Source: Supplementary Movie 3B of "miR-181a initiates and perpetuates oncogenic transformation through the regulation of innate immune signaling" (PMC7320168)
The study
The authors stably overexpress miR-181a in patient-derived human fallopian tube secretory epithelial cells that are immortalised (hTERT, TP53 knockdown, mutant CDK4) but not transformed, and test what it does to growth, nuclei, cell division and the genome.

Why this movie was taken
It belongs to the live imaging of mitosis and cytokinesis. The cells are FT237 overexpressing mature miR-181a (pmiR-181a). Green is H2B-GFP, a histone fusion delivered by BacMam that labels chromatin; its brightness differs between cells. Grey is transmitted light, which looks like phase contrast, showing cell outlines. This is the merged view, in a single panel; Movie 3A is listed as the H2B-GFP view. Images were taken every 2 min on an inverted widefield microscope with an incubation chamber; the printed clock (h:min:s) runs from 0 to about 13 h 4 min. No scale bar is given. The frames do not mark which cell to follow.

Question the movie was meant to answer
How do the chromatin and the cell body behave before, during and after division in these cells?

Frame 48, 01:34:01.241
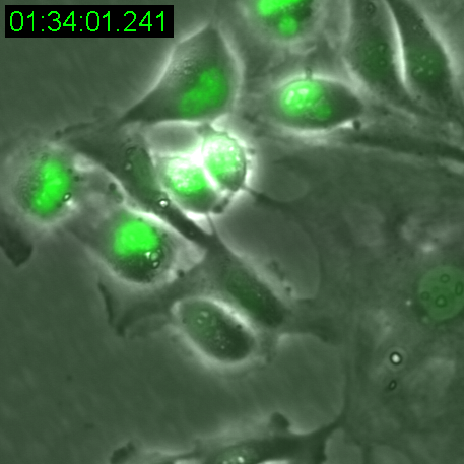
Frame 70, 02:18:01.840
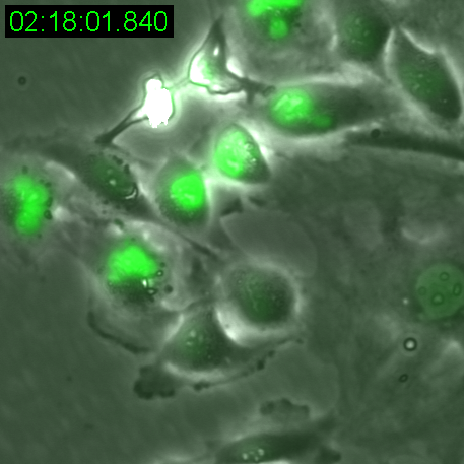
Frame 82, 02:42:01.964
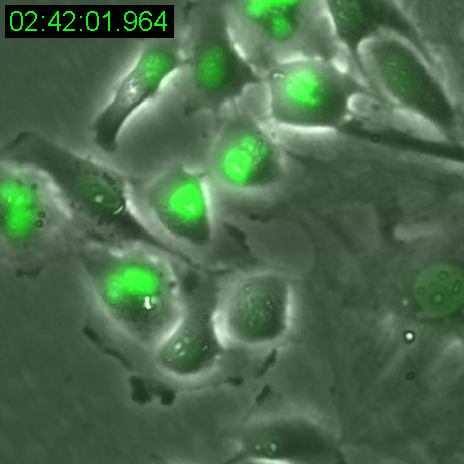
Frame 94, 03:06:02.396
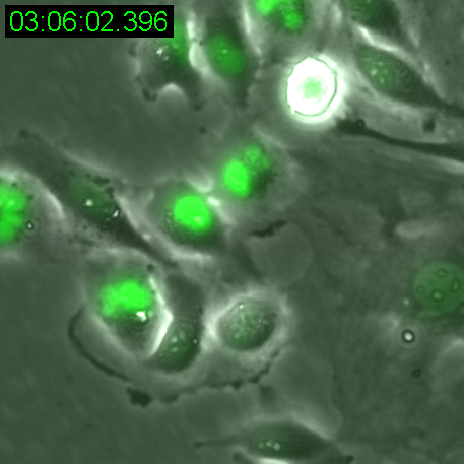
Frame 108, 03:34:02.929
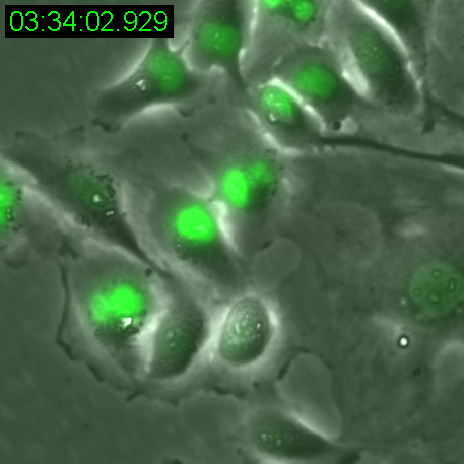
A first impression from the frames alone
A chromatin bridge outlasts cleavage by hours and parts as one sister starts directed spreading. Seen: the furrow forms at 1:22-1:24. A fine H2B strand is resolved from about 2:18, the nuclear gap grows from under half to about two nuclear diameters, and continuity is lost between about 8:30 and 8:56. The loss coincides with a ruffled lamella opening on the far side of the lower daughter and with a dim cell lying between the sisters. The pair already bridged at frame 1 lost its strand much sooner after filming began, at a shorter separation, so the two bridges did not fail at one common length. Known: bridge breakage in other human cells depends on actomyosin force. Inference: traction broke the strand, with shear by the intervening cell or nuclease weakening as alternatives.

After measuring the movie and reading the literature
Migrating sister cells part a lasting chromatin bridge
After one cell split, a thin thread of chromatin kept the two daughter nuclei joined for about seven hours, and it was lost from view around the time one daughter spread and pulled away fastest, although one event cannot show that pulling broke it.

Cause cannot be tested in these movies: there is no inhibitor, force or nuclease reporter, and only one bridge was followed from division to parting. 

What is seen is clear. A mother cell in this patch of fallopian tube cells cleaved at about 1:22, and its daughters stayed joined by a thread of chromatin for roughly seven hours. The H2B-only twin of the same field shows it. Until about 2:18 the bright nuclei hide the space between them, so the first hour is inferred. 

As the lower daughter crawled away, the gap between nuclear edges grew from 25-30 pixels at five hours to 90 at 8:44. The thread dimmed, about as much as stretching would predict, until its weakest point was barely above background. A lasting gap is visible from about 8:42-8:54, but a stricter threshold puts loss as early as 8:06. Both stubs keep ends, never rejoin, and the lower one is slack by about 11:02-11:26. The thread did part; the minute is uncertain. In Movie 3E a thread almost faded and then became clear again, a warning against reading fading as breakage. 

The lower daughter opened a lamella at about 8:22-8:50, and separation was fastest around 8:42. A match this close would arise at about 6% of arbitrary times, and it vanishes if loss came at 8:22-8:34. There was no recoil at two-minute sampling. Traction is my preferred reading at about one in two; earlier or later severing, weakening and the crossing neighbour remain open. 

The comparison with the older pair fails: that strand may already have been parted at frame 1. One piece of it later came free and persisted as an extranuclear H2B fragment to about 8:38. 

Of two bridges with a seen beginning, one parted. The other, in 3E, lasted about 110 minutes until its nuclei came back together. 

The source paper names this movie a nucleoplasmic bridge, and Fig. 3f shows this division bridged at about seven hours and apart at the end. It gives no lifetime, length or moment of parting in what I read. The biology is established in RPE-1 cells, where bridges live about ten hours, lengthen with migration and need actomyosin to break. What remains new is one spontaneous case, parting at about 41-48 um by my scale estimate.

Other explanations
1. Nuclease or gradual weakening, with pulling only finishing the job: about 0.15. For: the break lies beside a bead and at short length. Against: dimming needs no more than stretching. Nothing reports nuclease or envelope state. 
2. Not broken at 8:46, only thinned below detection or out of focus, with true severing earlier or later: about 0.2. For: weakest signal 0.35-0.6 grey levels; in 3E a strand almost faded at frames 99-105 and was clear again at 111-117. Against: both stubs keep ends once the neighbour has moved off, never rejoin, and the lower goes slack. 
3. Shear or pinching by the dim neighbour: about 0.1. For: the gap opens beside its nucleus. Against: it lay beside the visible strand for nearly an hour. 
4. Extrachromosomal H2B or reporter protein in the intercellular bridge rather than DNA (PMC6912571): about 0.05. Against: stubs continuous with tapered nuclear tips, lasting hours. 
5. First reader's comparison with the already bridged pair: not usable. It may already have been parted at frame 1; stub and bead with a gap are clear by frames 5-8 (0:08-0:14), and its age is unknown.

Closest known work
Nearest: PMC7347108 (Umbreit 2020; opened). Same: bridges last hours into interphase (half-life about 10 h), extend with migration, need extension and actomyosin to break, leave stubs. Differs: RPE-1, induced bridges, about 150 um, with perturbations. Left as new: one spontaneous bridge in a fallopian tube line, parting at about 41-48 um. 
PMC8160109 (review; opened): force and TREX1 routes. 
PMC6912571 (opened): H2B at the midbody independent of DNA. 
PMC2851613 (opened): H2B-GFP HeLa time-lapse, bridges giving micronuclei and buds. 
PMC12528419 and PMC10131833 (abstracts only): nuclear tension through LINC; ANKLE1 acting on bridges at the midbody.

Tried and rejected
Straight tip-to-tip strips failed because the strand bends round the neighbour. Ridge noise percentiles were spoiled by an edge in the chosen area. The path-excess measure follows the neighbour's nucleus after about frame 266 and was ignored there. Ridge-connectivity lengths vary with threshold, and the frame-280 reading joins the neighbour. Stage drift affects absolute speeds, so separation was used. My earlier view that fading itself pointed to weakening was dropped after the stretch test. Visible positive control: the strand at frames 200-242.

